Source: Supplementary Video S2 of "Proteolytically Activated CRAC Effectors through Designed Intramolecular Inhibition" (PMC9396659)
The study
The authors engineer PACE, a protein built from CAD, the part of STIM1 that opens Orai1 calcium channels in the plasma membrane. CAD is flanked by two coiled-coil peptides meant to hold it inactive, joined through TEV protease cutting sites. They test whether a protease can control it.

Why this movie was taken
It tests PACE with a split TEV protease whose halves are designed to join when abscisic acid (ABA) is added. The title card says HEK293T cells (the text says HEK293). Cells carry the calcium dye CalRed, excited at 488 nm and read at two emissions: about 525 nm (calcium-free dye) and about 660 nm (calcium-bound dye); the ratio reports calcium. PACE also carries mCherry. Live confocal time-lapse, 40x objective. Two panels side by side, probably the two emission channels, but they are unlabelled and which is which is unsure. Scale bars 50 µm. A clock is printed in each panel, but its reading in the last frame is negative and looks unreliable; the frame interval and moment of ABA addition are not given.

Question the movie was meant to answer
Does the CalRed signal change after ABA is added, and if so, when and in which cells?

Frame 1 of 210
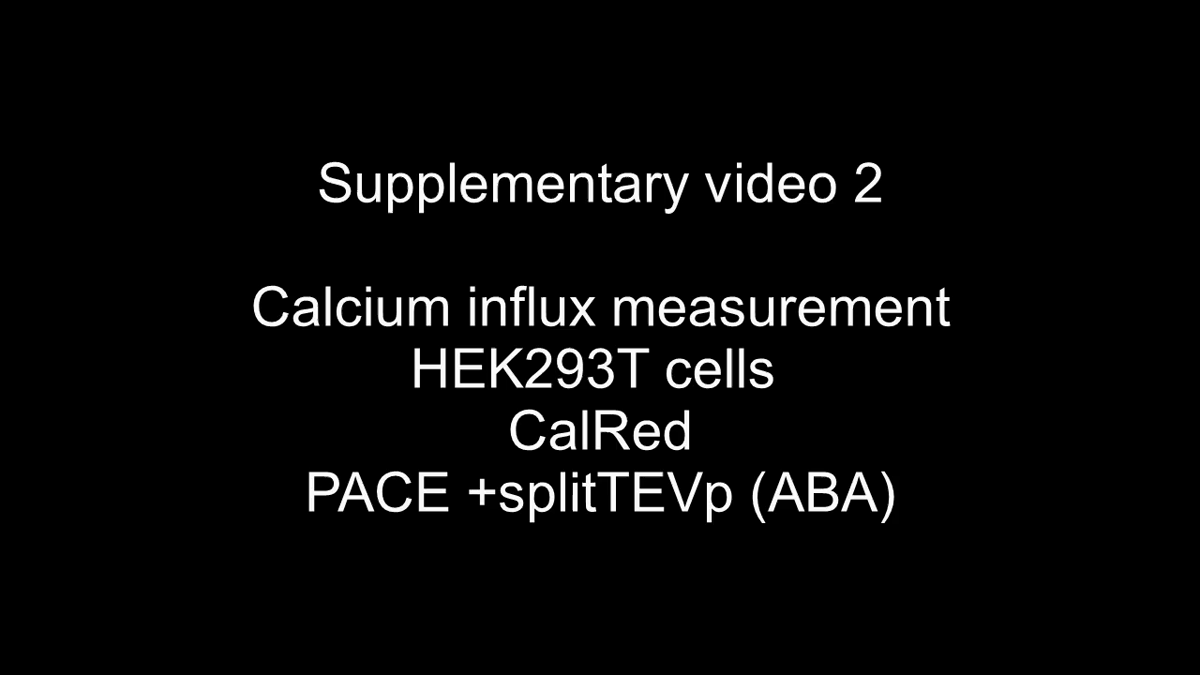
HEK293T cells normally hold cytosolic calcium near 100 nM, against a millimolar concentration outside, so even a modest opening of plasma-membrane channels should raise it. In native store-operated entry, STIM1 in the ER membrane senses falling ER calcium, unfolds and exposes its CAD segment, which binds Orai1 at ER–plasma membrane junctions and gates it open. PACE removes the need for store depletion: it carries CAD alone, clamped by two coiled-coil peptides that a protease should release by cutting the TEV sites in the linkers. Here that protease is split, and ABA is meant to bring its halves together. A response must therefore pass through ABA entry, reassembly of the protease, cleavage, loss of the clamp and CAD binding to Orai1, so I would expect a lag, probably of minutes, and differences between cells according to how much of each part they express. Pumps such as PMCA and SERCA will oppose the influx. CalRed should report a rise as more calcium-bound and less calcium-free emission, though PACE's mCherry could add to the longer-wavelength channel.

This frame is only the title card naming these components; no cells are visible yet, so their resting calcium and the tightness of the clamp remain unknown.

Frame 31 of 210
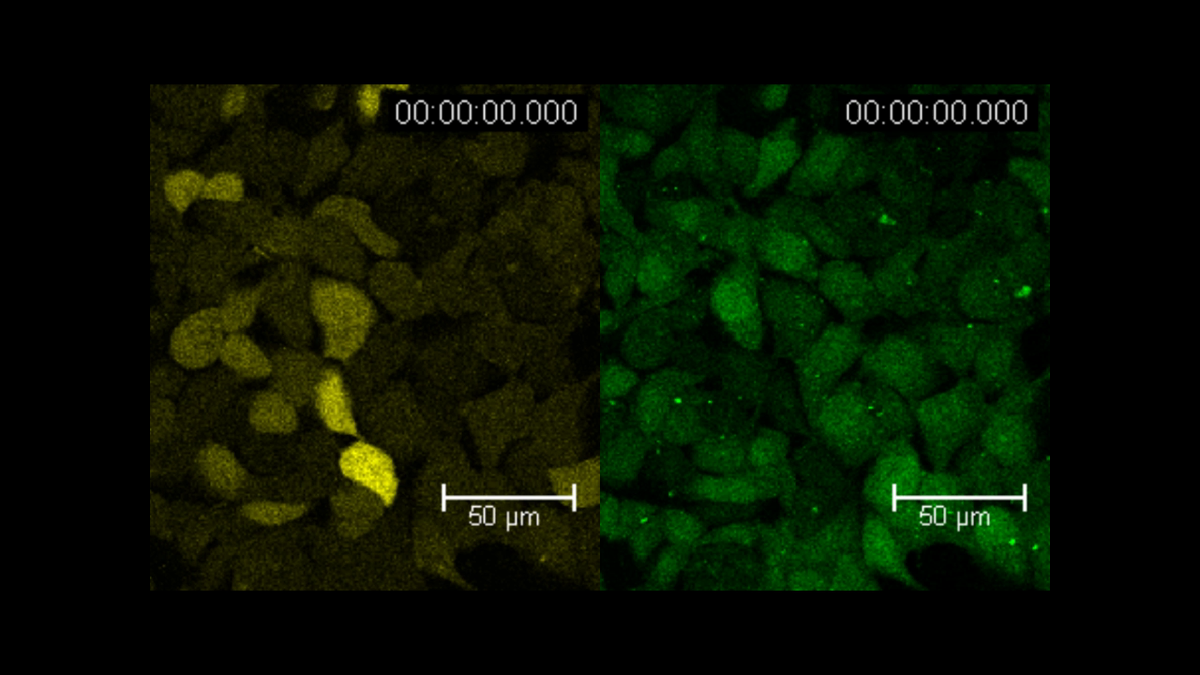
At the start of recording the HEK293T cells already differ from one another. Nearly all share a diffuse, moderate signal in one channel, as expected if most took up CalRed, whereas in the other a minority stand out strongly against dim neighbours. These standout cells are ordinary or rather dim in the first channel, so extra dye does not easily explain them. If the patchy channel is the longer-wavelength one, which this pattern favours, they could be transfected cells whose PACE mCherry adds to the emission, or cells whose calcium is already high because the clamp leaks or the split protease joins without ABA. Their relative dimness in the other channel would fit high calcium, but one time point cannot separate the two: mCherry should stay steady, while calcium can change. Small bright spots in the widely shared channel are probably dye trapped in vesicles or aggregates.

The clock reads zero, but whether ABA is present is unknown, so this serves only as the starting reference.

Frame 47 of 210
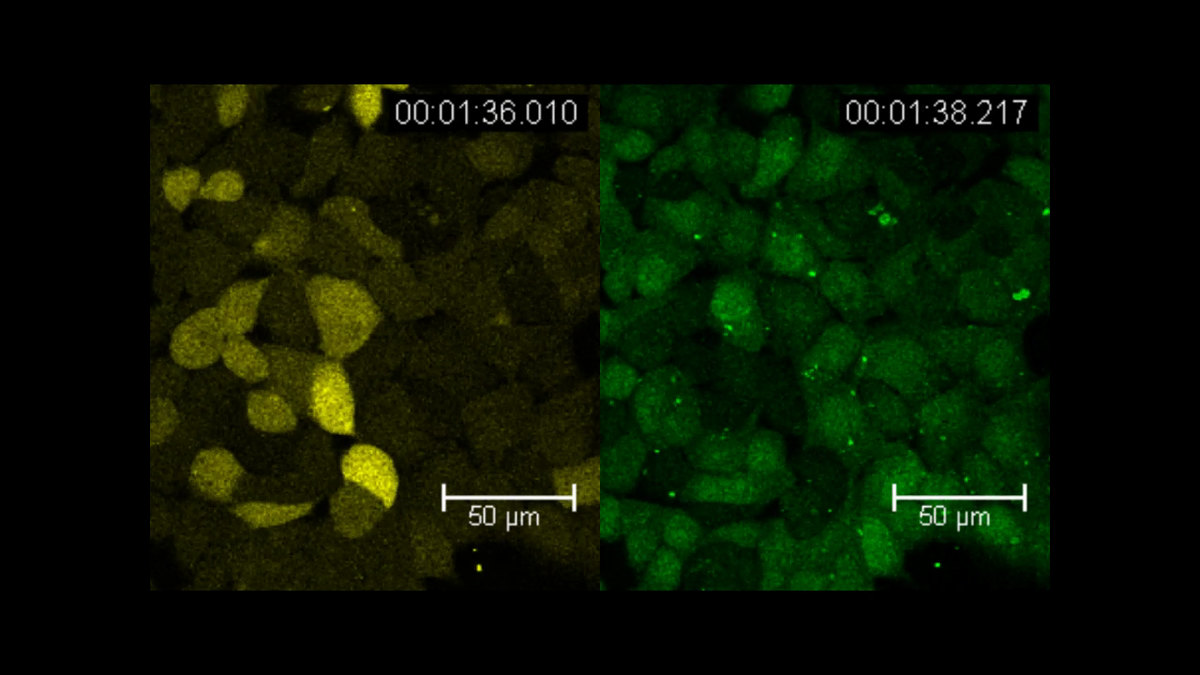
Some HEK293T cells shift their calcium even before the dish is disturbed, so their resting state is not fixed. From 0:00 to 1:12 several standout cells of the left-hand group, and the thin curved cell below them, gain roughly a fifth in the patchy channel while losing about a fifth in the other; the dim neighbours stay level. Opposite changes in one cell are what calcium-bound and calcium-free CalRed should show, and constant PACE mCherry could not produce them, so the patchy channel probably carries the calcium-bound signal. A leak is plausible: split TEV halves can associate and cut without inducer (PMC2760398), which would free some CAD. The brightest cell, lowest of the standouts, and the slender cell above it change much less, perhaps because their dye is nearly saturated or mCherry dominates.

Between 1:18 and 1:24 many cells change outline together; the slender cell broadens and loses its thin contact with the bright cell below. This is a step in focal plane, not swelling, and bright-cell edges were already jagged at 1:18. The authors' companion recording with rapamycin is jolted at almost the same time, about 1:26 to 1:32, so this is probably when ABA was added, though nothing in the movie marks it.

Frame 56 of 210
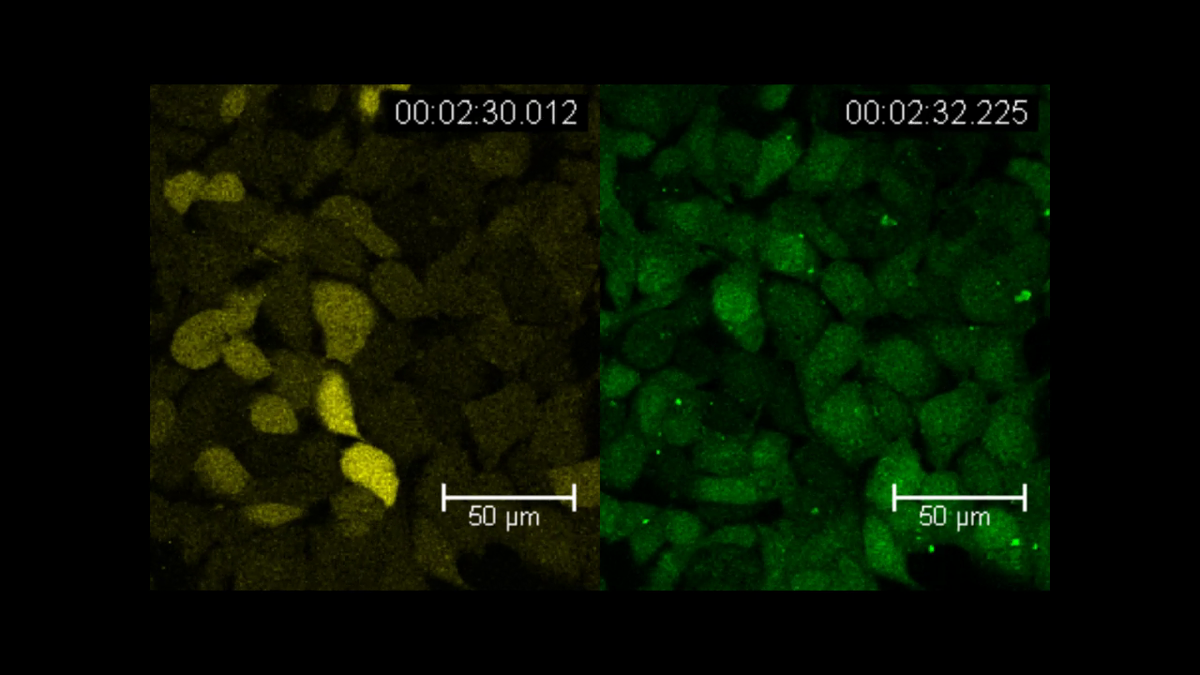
Calcium now begins to fall in the moderately bright standout HEK293T cells, so pumps such as PMCA and SERCA are outpacing whatever leak had raised it. Their ratio of calcium-bound to calcium-free CalRed peaks between about 1:42 and 2:06, then drops by some 10 to 35% by 2:30, mostly because the calcium-bound signal dims while the calcium-free signal holds. The slender cell and the brightest standout below it fall less, by about a tenth, and the dim neighbours barely change, so bleaching or a shared focus shift is not enough to explain it. No cell yet shows a new rise that could be credited to Orai1.

Focus also drifts back toward its earlier level: the slender cell narrows again and regains its thin link to the cell below, which was therefore out of focus at 1:36, not retracted. If ABA arrived near 1:24, a minute without a rise is unsurprising. In other work a rapamycin-joined split TEV protease cut only about 20 to 30% of its reporter in 20 minutes at room temperature (PMC2760398), so freed CAD should build up slowly.

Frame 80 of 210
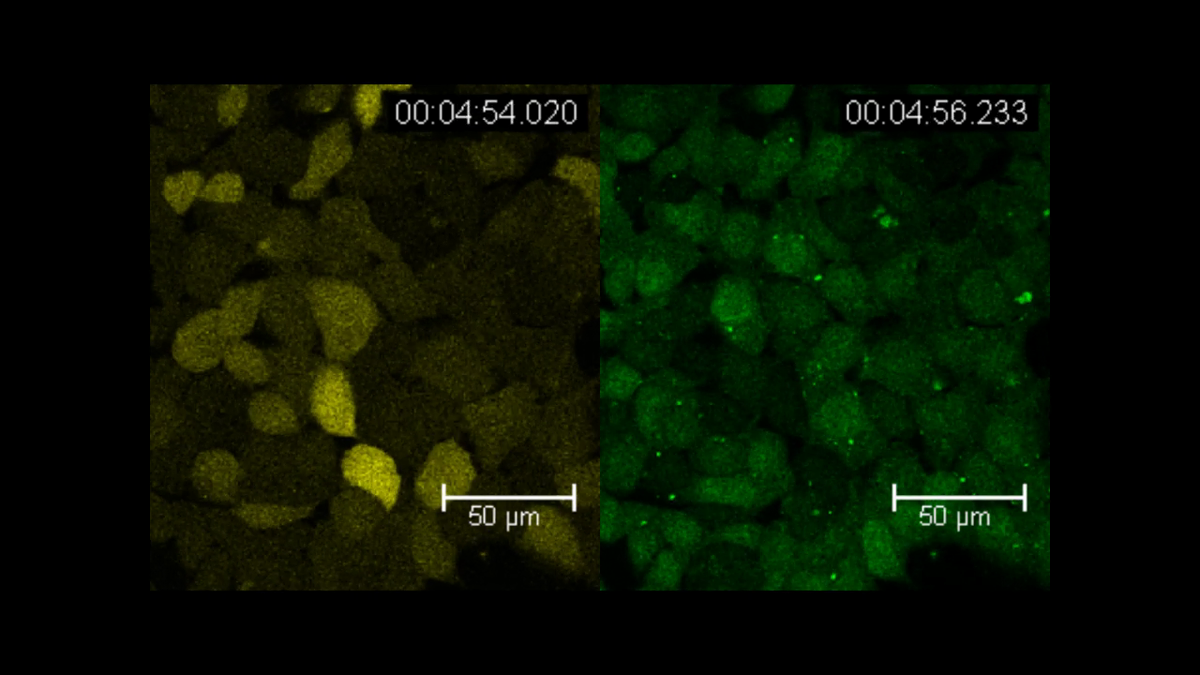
Calcium does two different things in two sets of HEK293T cells. The moderately bright standouts keep clearing calcium: calcium-bound CalRed dims and calcium-free CalRed brightens until about 3:36 to 4:12, where the ratio bottoms out some 30 to 50% below its 2:30 level in most of them. By 4:54 several are turning upward. The brightest standout and the slender cell change far less, as if their dye were nearly saturated or mostly masked by mCherry.

Meanwhile cells that had not stood out raise calcium sharply. The cell beside the open gap at the lower margin goes first, around 4:00 to 4:06, then one near the upper edge at 4:12 to 4:18, and a small dim cell in the lower left group, which peaks at 4:42 and is nearly back by 4:54. Another to the right of the slender cell brightens from about 4:36, and two more, beside the lowest standout and at the upper right margin, jump between 4:48 and 4:54. Each loses about a third of its calcium-free signal as its calcium-bound signal rises, which focus drift cannot do.

Most of these rises take only about 6 to 18 seconds, so sudden ER release is likelier than slow accumulation of cleaved PACE. Their clustering within a minute suggests a shared trigger, but the scattered order does not look like one travelling wave.

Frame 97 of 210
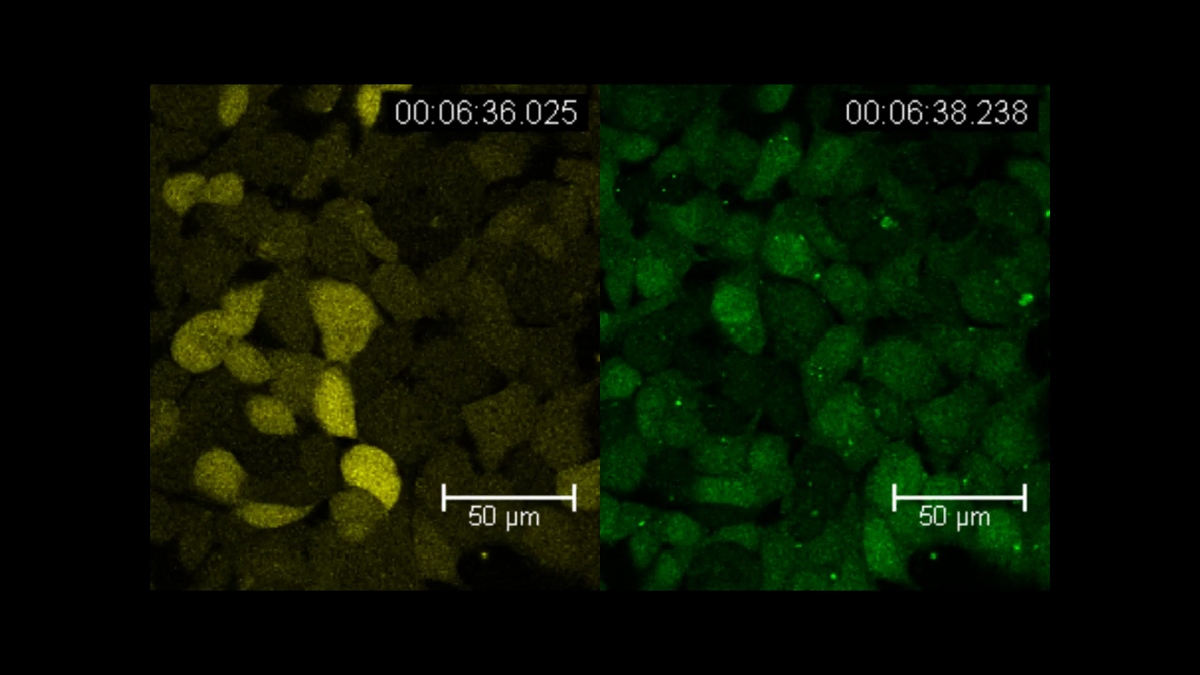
The standout HEK293T cells now load with calcium, and this is the slow response the design predicts. From about 4:30 their calcium-bound CalRed climbs while their calcium-free CalRed falls. By 6:36 the ratio has risen about 1.5- to 2.5-fold in the left-hand group, the cell at the lower left, the broad cell above the slender one and the cell at the lower right margin. Non-standout neighbours keep or regain calcium-free signal over the same time, so neither sharper focus nor mCherry explains it. Sustained Orai1 entry driven by accumulating free CAD fits best, although no signal here reports CAD release itself. The brightest standout and the slender cell hardly move.

The brief spikes end separately. The small cell at the lower left is already back at rest by about 5:06. The cell beside the lowest standout peaks at 5:00 and recovers by about 5:40; the upper cell stays high until about 5:25, then falls by 6:15. The cell at the upper right margin halves its excess within about 20 seconds but takes until about 6:30 to settle. One cell further right flickers at 5:18. All regain much of their calcium-free signal, so pumps have cleared real transients; ER release remains the likelier source.

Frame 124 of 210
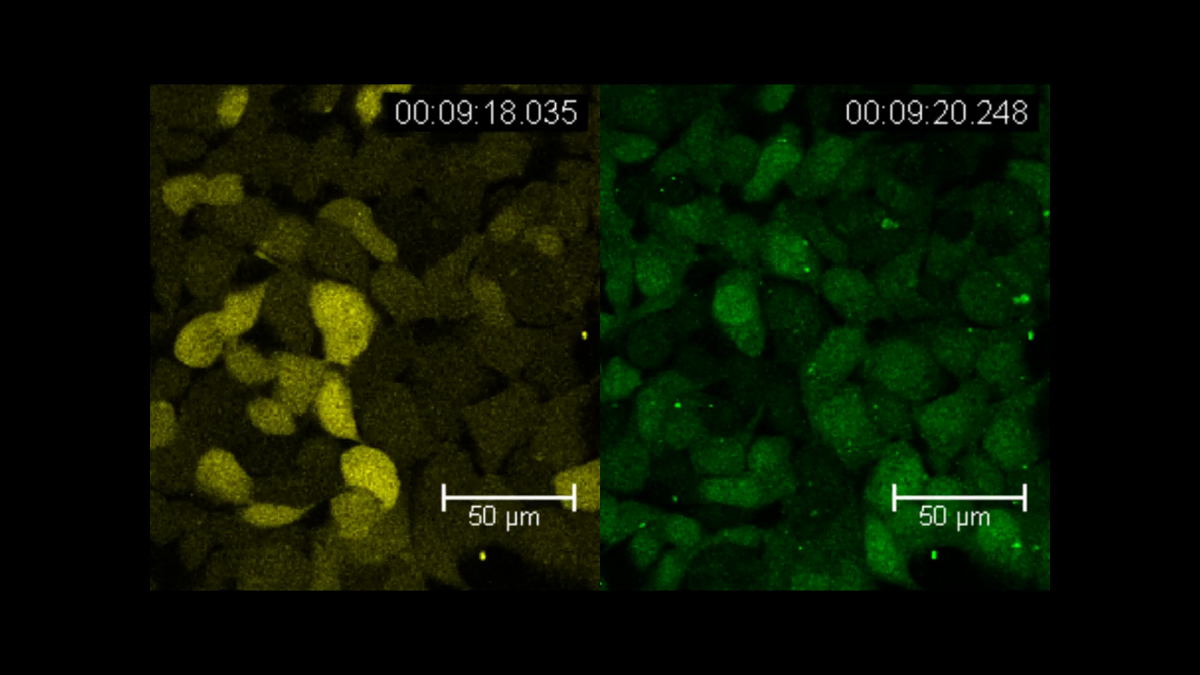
The HEK293T standouts are no longer in step: some reach a plateau while others are still loading calcium. In the left-hand group and the lower left cell the ratio levels off between about 7:40 and 9:00. The broad standout, the cell between it and the left-hand group, the cell under the lowest standout and those at the left and lower right margins keep gaining calcium-bound CalRed and losing calcium-free CalRed to 9:18, their ratios rising another 1.6- to 2.2-fold. The elongated cell above the group joins, roughly doubling its ratio, and two small cells at the upper right rise too. Most neighbours stay dim and keep their calcium-free signal, so calcium does not spread from cell to cell.

A plateau can mean that Orai1 entry is matched by PMCA and SERCA. Slow calcium-dependent inactivation is another brake; in other work calcium-calmodulin promotes it even when the channel is opened by SOAR, the minimal activating fragment that overlaps CAD (PMC5648805). The dye may also be nearing saturation, since these cells approach the ratio that the brightest ones had from the start. The staggered timing is what different doses of PACE and protease would give.

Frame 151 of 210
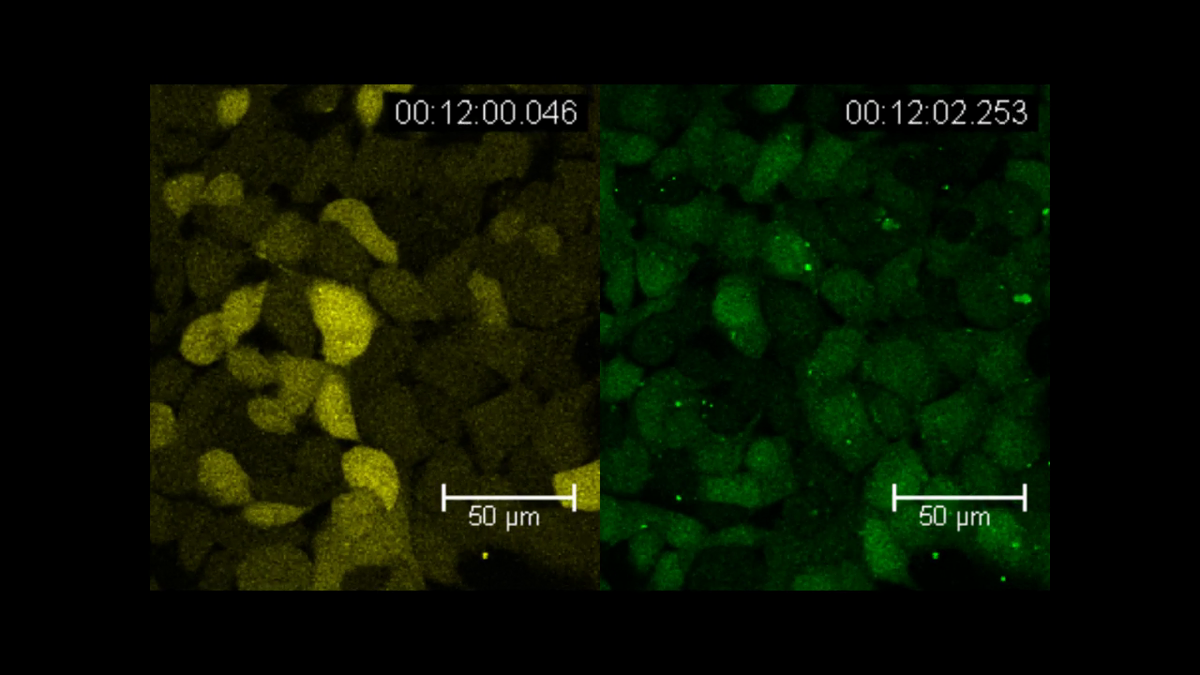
Calcium entry keeps recruiting HEK293T cells while the earliest responders hold or ease slightly. The elongated cell above the group nearly doubles its ratio between 9:18 and 12:00, its calcium-bound CalRed climbing as its calcium-free CalRed drops further. The cell at the lower right margin and the broad standout also continue upward. The narrow cell to the right of the broad standout starts its own climb at about 11:20. These minutes-long, one-way rises fit gradual CAD release better than ER release, and there are no new spikes like those near 4:30.

The early left-hand cells lose a little ratio, about a tenth or less in several, which may be slow channel inactivation, better pumping or dye bleaching. The broad cell beneath the lowest standout gains signal and becomes wide and even. Its outline broadens with a small focus change, but its calcium-free signal falls by nearly a fifth, somewhat more than in the dim neighbours, so a modest real rise is likely. Calcium-free CalRed fades by only about a tenth in those neighbours, as bleaching or focus drift would do; the larger losses belong to the responding cells.

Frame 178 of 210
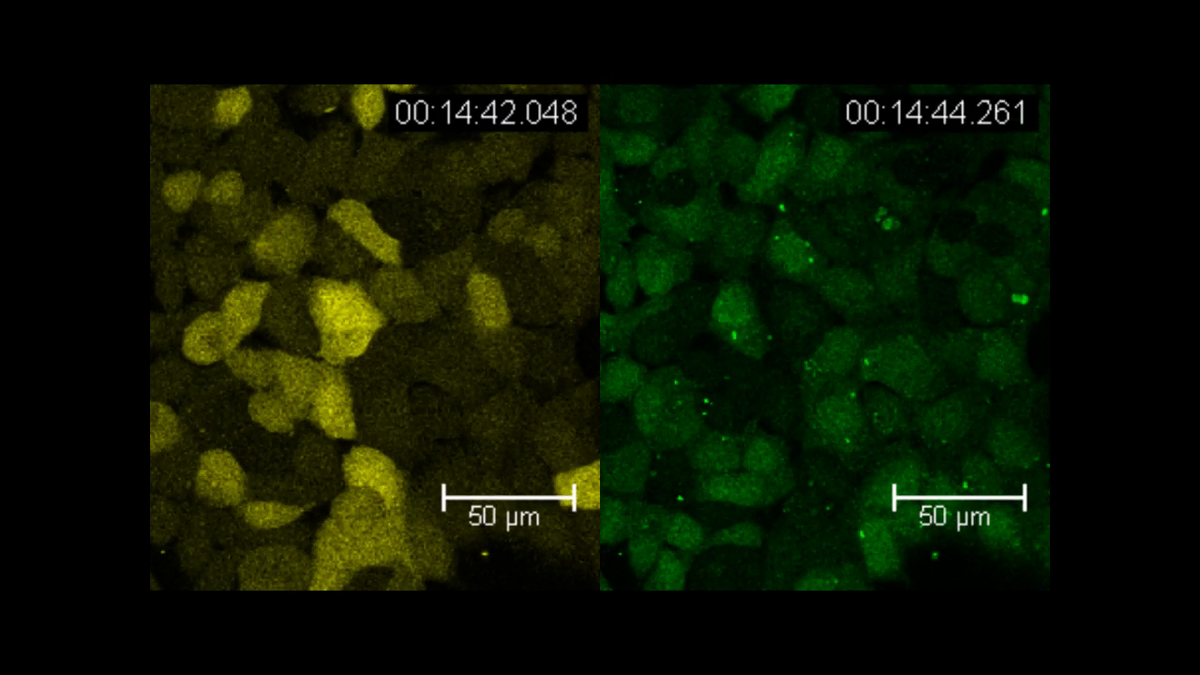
Late HEK293T responders are now filling with calcium. The narrow cell to the right of the broad standout more than doubles its ratio between 12:00 and 14:42: calcium-bound CalRed rises about 1.8-fold while calcium-free CalRed falls by about a fifth, although dim neighbours nearby hold theirs. The rounded cell left of the elongated one and the broad cell beneath the lowest standout climb more gently, the first with a clear calcium-free loss and the second with little. The cell at the lower right margin rises by a further third, and the elongated cell slightly more. This suits late CAD release in cells with less protease or less PACE.

The cell just right of the broad standout brightens by nearly half with only a small loss of calcium-free signal, so its rise is less certain. The broad standout itself levels off near 13:00 and then eases slightly. Outlines still shift, as where the slender cell merges with its left neighbours, so changes seen in one channel alone remain doubtful. From about 14:00 a few non-responding cells, including the dim one left of the broad standout, fade in both channels, which is loss from the optical section or of dye, not calcium handling. Most other neighbours stay at rest.

